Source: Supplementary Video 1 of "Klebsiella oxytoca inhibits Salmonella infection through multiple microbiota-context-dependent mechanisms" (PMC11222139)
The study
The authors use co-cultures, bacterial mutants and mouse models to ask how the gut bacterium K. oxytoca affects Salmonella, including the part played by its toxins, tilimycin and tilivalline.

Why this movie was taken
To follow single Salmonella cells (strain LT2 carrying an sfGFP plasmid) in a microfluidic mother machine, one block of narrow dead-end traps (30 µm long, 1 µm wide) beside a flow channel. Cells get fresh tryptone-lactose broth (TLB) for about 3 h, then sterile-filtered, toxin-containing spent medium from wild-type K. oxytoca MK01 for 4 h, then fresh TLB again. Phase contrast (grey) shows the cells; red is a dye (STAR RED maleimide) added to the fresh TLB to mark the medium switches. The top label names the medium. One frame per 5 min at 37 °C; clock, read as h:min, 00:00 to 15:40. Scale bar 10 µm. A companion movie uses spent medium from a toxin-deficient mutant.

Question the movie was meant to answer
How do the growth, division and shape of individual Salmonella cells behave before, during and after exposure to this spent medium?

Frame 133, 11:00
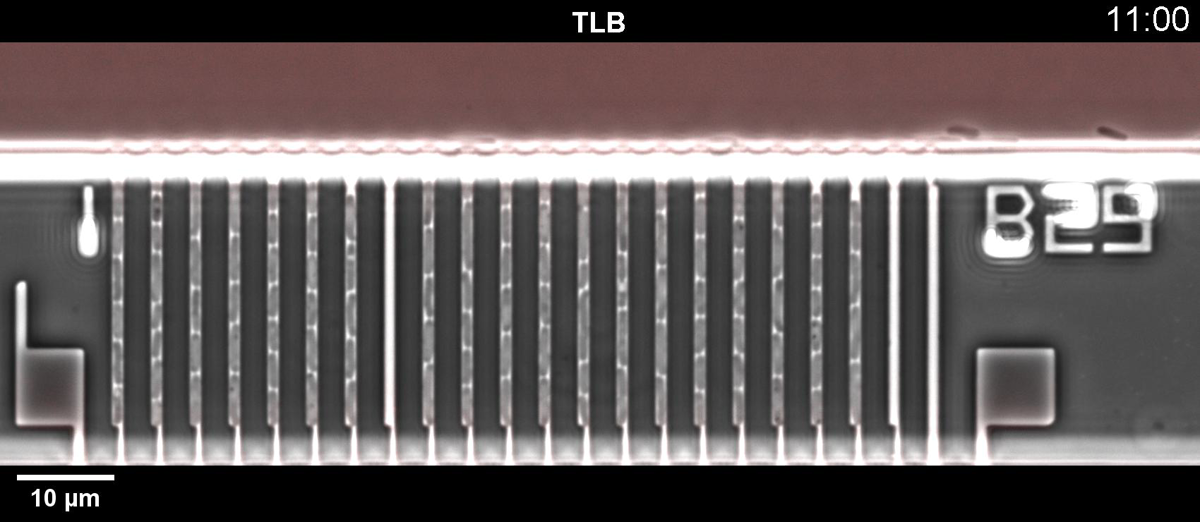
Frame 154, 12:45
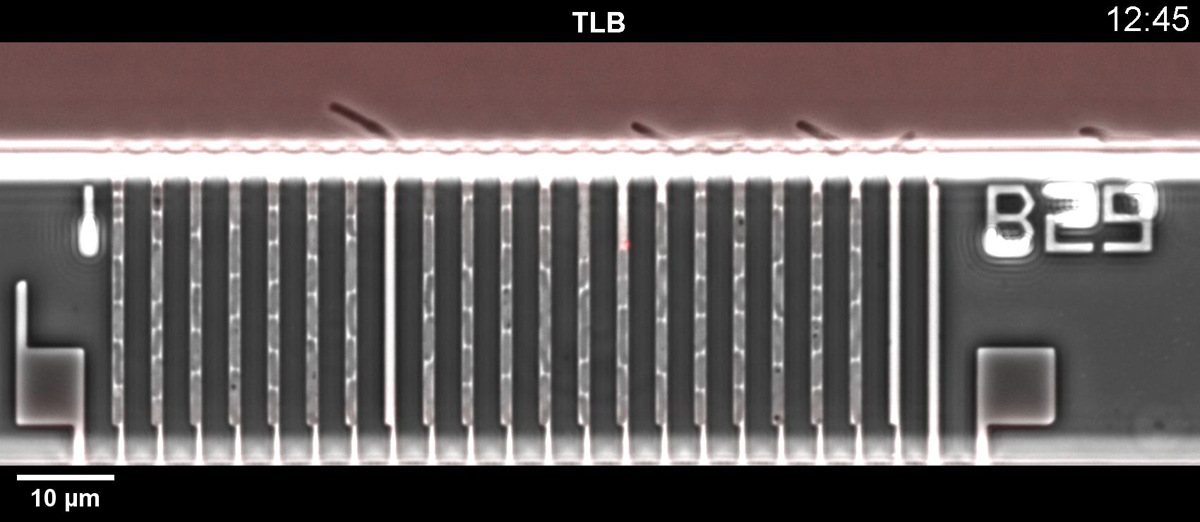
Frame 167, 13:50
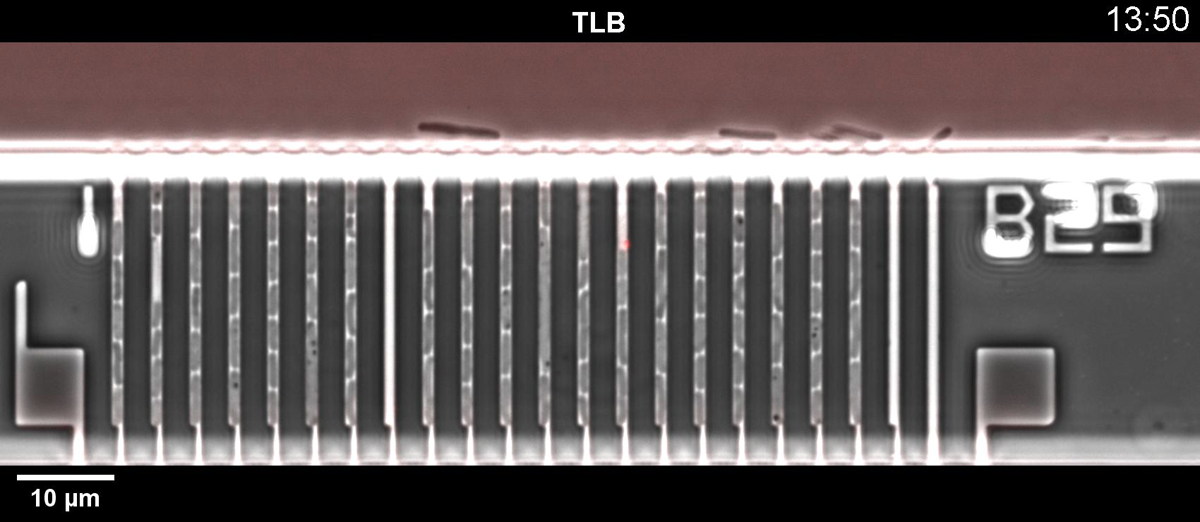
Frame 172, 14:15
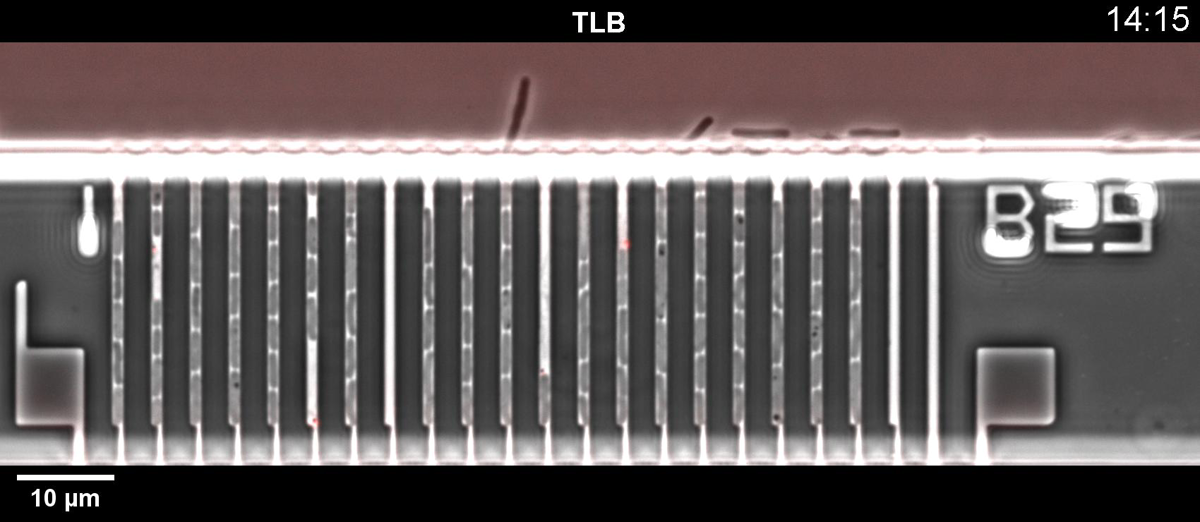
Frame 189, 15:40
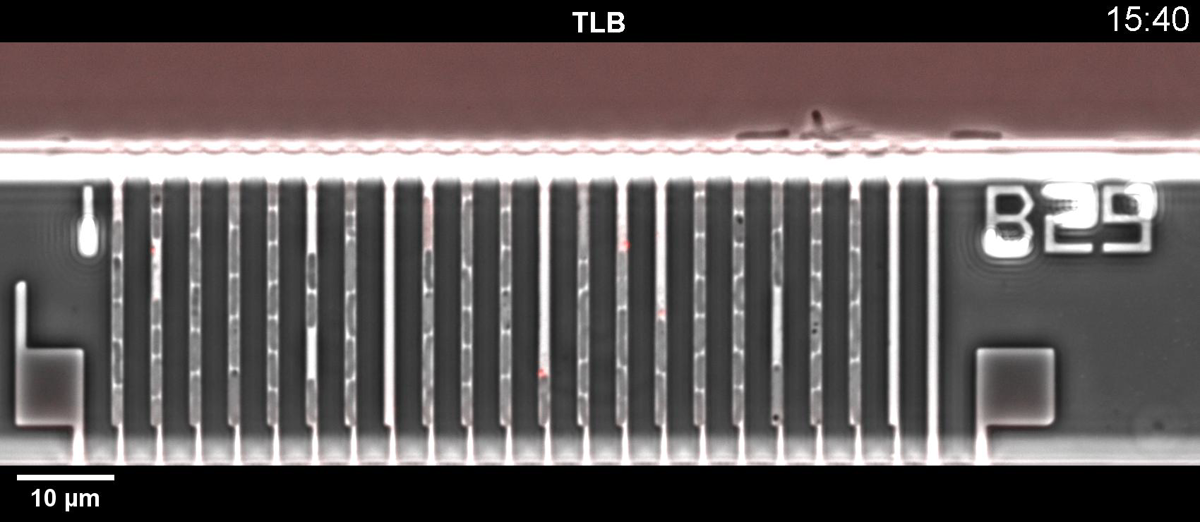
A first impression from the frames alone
Abrupt single-cell lysis starts about 4.5 h after the toxic medium is removed and falls mostly between 6.5 and 8.5 h. Seen: cells lose their dense contents within one 5 min frame. The first likely event is at 11:40, then a gap, then events at 13:25, 13:50, 14:00 and 14:10, and more at 15:20 and 15:40. Where intact neighbours plug the trap, washout cannot explain the loss. The notes record no dye-marked remains in the toxin-deficient companion. Established: LT2 prophages can be induced by DNA damage through SOS. Inference: the delay and suddenness suggest a switch-like lysis programme such as prophage induction, although failure of the wall in long filaments would look the same. The lag is much longer than a typical prophage cycle in fast-growing cells, so slow biosynthesis or slow replication of lesions would have to delay it.

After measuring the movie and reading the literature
Late cell bursting, mostly in regrowing cells
Hours after toxic Klebsiella medium is washed away, six Salmonella cells in this movie burst within five minutes and a seventh became leaky, and six of these seven had begun to elongate again without dividing.

First, what could not be tested: this is one block with seven events, no second toxin movie, and no phage, SOS or ampicillin-free data. Cause and mechanism are therefore inferred.

Salmonella here grows fast, stops in toxin-containing Klebsiella medium, and mostly stays arrested when fresh medium returns. Then a few cells vanish suddenly. Six lose their dense contents between two 5-min frames, at 11:40, 13:50, 14:00, 14:10, 15:20 and 15:40, that is 4.7 to 8.7 h after washout. A seventh, at 15:20, takes up dye but keeps its outline. Intact neighbours plug two of the traps, and stained remains persist at five of six lysis sites and in no other trap. The reader's 13:25 event could be washout. In the toxin-deficient control, 0 of 21 traps show stained remains and division resumes at once.

The new element is which cells are lost. Of 12 tracked cells that lengthened at least 1.2-fold late, without dividing, six were lost; of 72 others, one (x=626, added by hand). Fisher p is about 1.5e-5, and similar at two other cut-offs, but the cut-off was chosen after looking and cells in one trap are not independent. Against the idea: the first cell to lyse was hardly growing, six late elongators survived to the end, one lost cell had lengthened only 1.24-fold, and the delay from onset of elongation ranged from 70 to 245 min. I put growth-dependent death at about 65% for this block.

The executioner is open. Prophage induction is plausible: tilimycin induces the recA promoter in E. coli, and in S. Typhimurium recovery after ciprofloxacin is crucial for prophage induction, though there Gifsy-1 rose only weakly in the wild type. The main rival is wall failure: all media carried 100 ug/ml ampicillin, with plasmid resistance, and beta-lactam lysis rises with filament length. Controls grow well in that ampicillin, and no length threshold appears. I give each about 40%. Dark inclusions and internal texture did not separate lost cells from survivors.

The paper reports lysis, pictures one case (apparently x=315) and counts it in mother cells (Fig. 3j-l). Left as new are the event times and the link with regrowth. Colibactin is a close precedent for prophage induction by a gut genotoxin. The useful tests are prophage-free LT2 and a run without ampicillin.

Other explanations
1. Prophage lysis (about 40%). For: tilimycin alkylates DNA and induces PrecA in E. coli; in S. Typhimurium the recovery phase after ciprofloxacin is crucial for prophage induction, which is ATP dependent; lysis within 5 min. Against: no phage or SOS signal in this movie; in that same study Gifsy-1 was only weakly induced in the wild type, more in the tisAB mutant; x=432 leaks rather than bursts; lag of 70-245 min even from growth onset is mostly longer than the 50-60 min cited for lambda.
2. Wall failure of elongating, non-dividing cells, possibly with ampicillin (about 40%). For: Methods put 100 ug/ml ampicillin in all media, strain ApR by plasmid; beta-lactam lysis probability rises with filamentation. Against: controls regrow in the same ampicillin; lengths before lysis span 61-146 px with no threshold; x=626 and x=160 hardly elongated.
3. Passive decay, aggregation, osmotic damage (about 20%). For: x=626 lysed while flat; dark inclusions precede some lyses (x=664). Against: inclusions also sit in survivors (x=820, 742, 238).
4. Washout or imaging artefact (<3% for the set). Against: plugged traps, stained remains, little drift. x=121 may be washout.

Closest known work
Nearest opened: PMC11222139 (source), same movie, already reports delayed lysis and pictures one elongating cell that lyses. Left as new: the event times and the regrowth-lysis association in one block.
- PMC12626290 (passages read): recovery phase crucial for prophage induction in S. Typhimurium after ciprofloxacin. Same logic; different genotoxin; no single-cell lysis timing seen.
- PMC10433948 (passages read): Gifsy-1 lysis genes reduce ciprofloxacin persisters in strain 14028; not LT2 or tilimycin.
- PMC8907063 (passages read): colibactin induces prophages, tested also with S. Typhimurium; different toxin.
- PMC9613472 (passages read): tilimycin is bactericidal, alkylates DNA, induces PrecA in E. coli; no prophage result in passages seen.
- PMC10333910 (passages read): beta-lactam lysis probability rises with filamentation in E. coli. Same association, known drug.
- PMC6414640, PMC10710452 (abstracts only): post-ofloxacin filamentation with SOS; genotoxin-driven explosive lysis in a microfluidic device.

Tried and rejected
- Loss of internal mottling before lysis: seen by eye, but the texture measure also fell across the population and varied with frame; not claimed.
- Dark inclusions as a lysis marker: also in survivors.
- Length threshold: 61-146 px, none.
- Early regrowth (frames 84-120) as predictor: p=0.07.
- A constant delay from growth onset: 70-245 min, not constant.
- First growth table was mis-sorted and counted missing values as non-growers; replaced by a check.
- Abrupt bright gaps inside cells (x=626, 354, 432, 664; frames about 124-150) reverse later; not counted as lysis.
- Scale-bar measurement failed, so lengths stay in pixels.

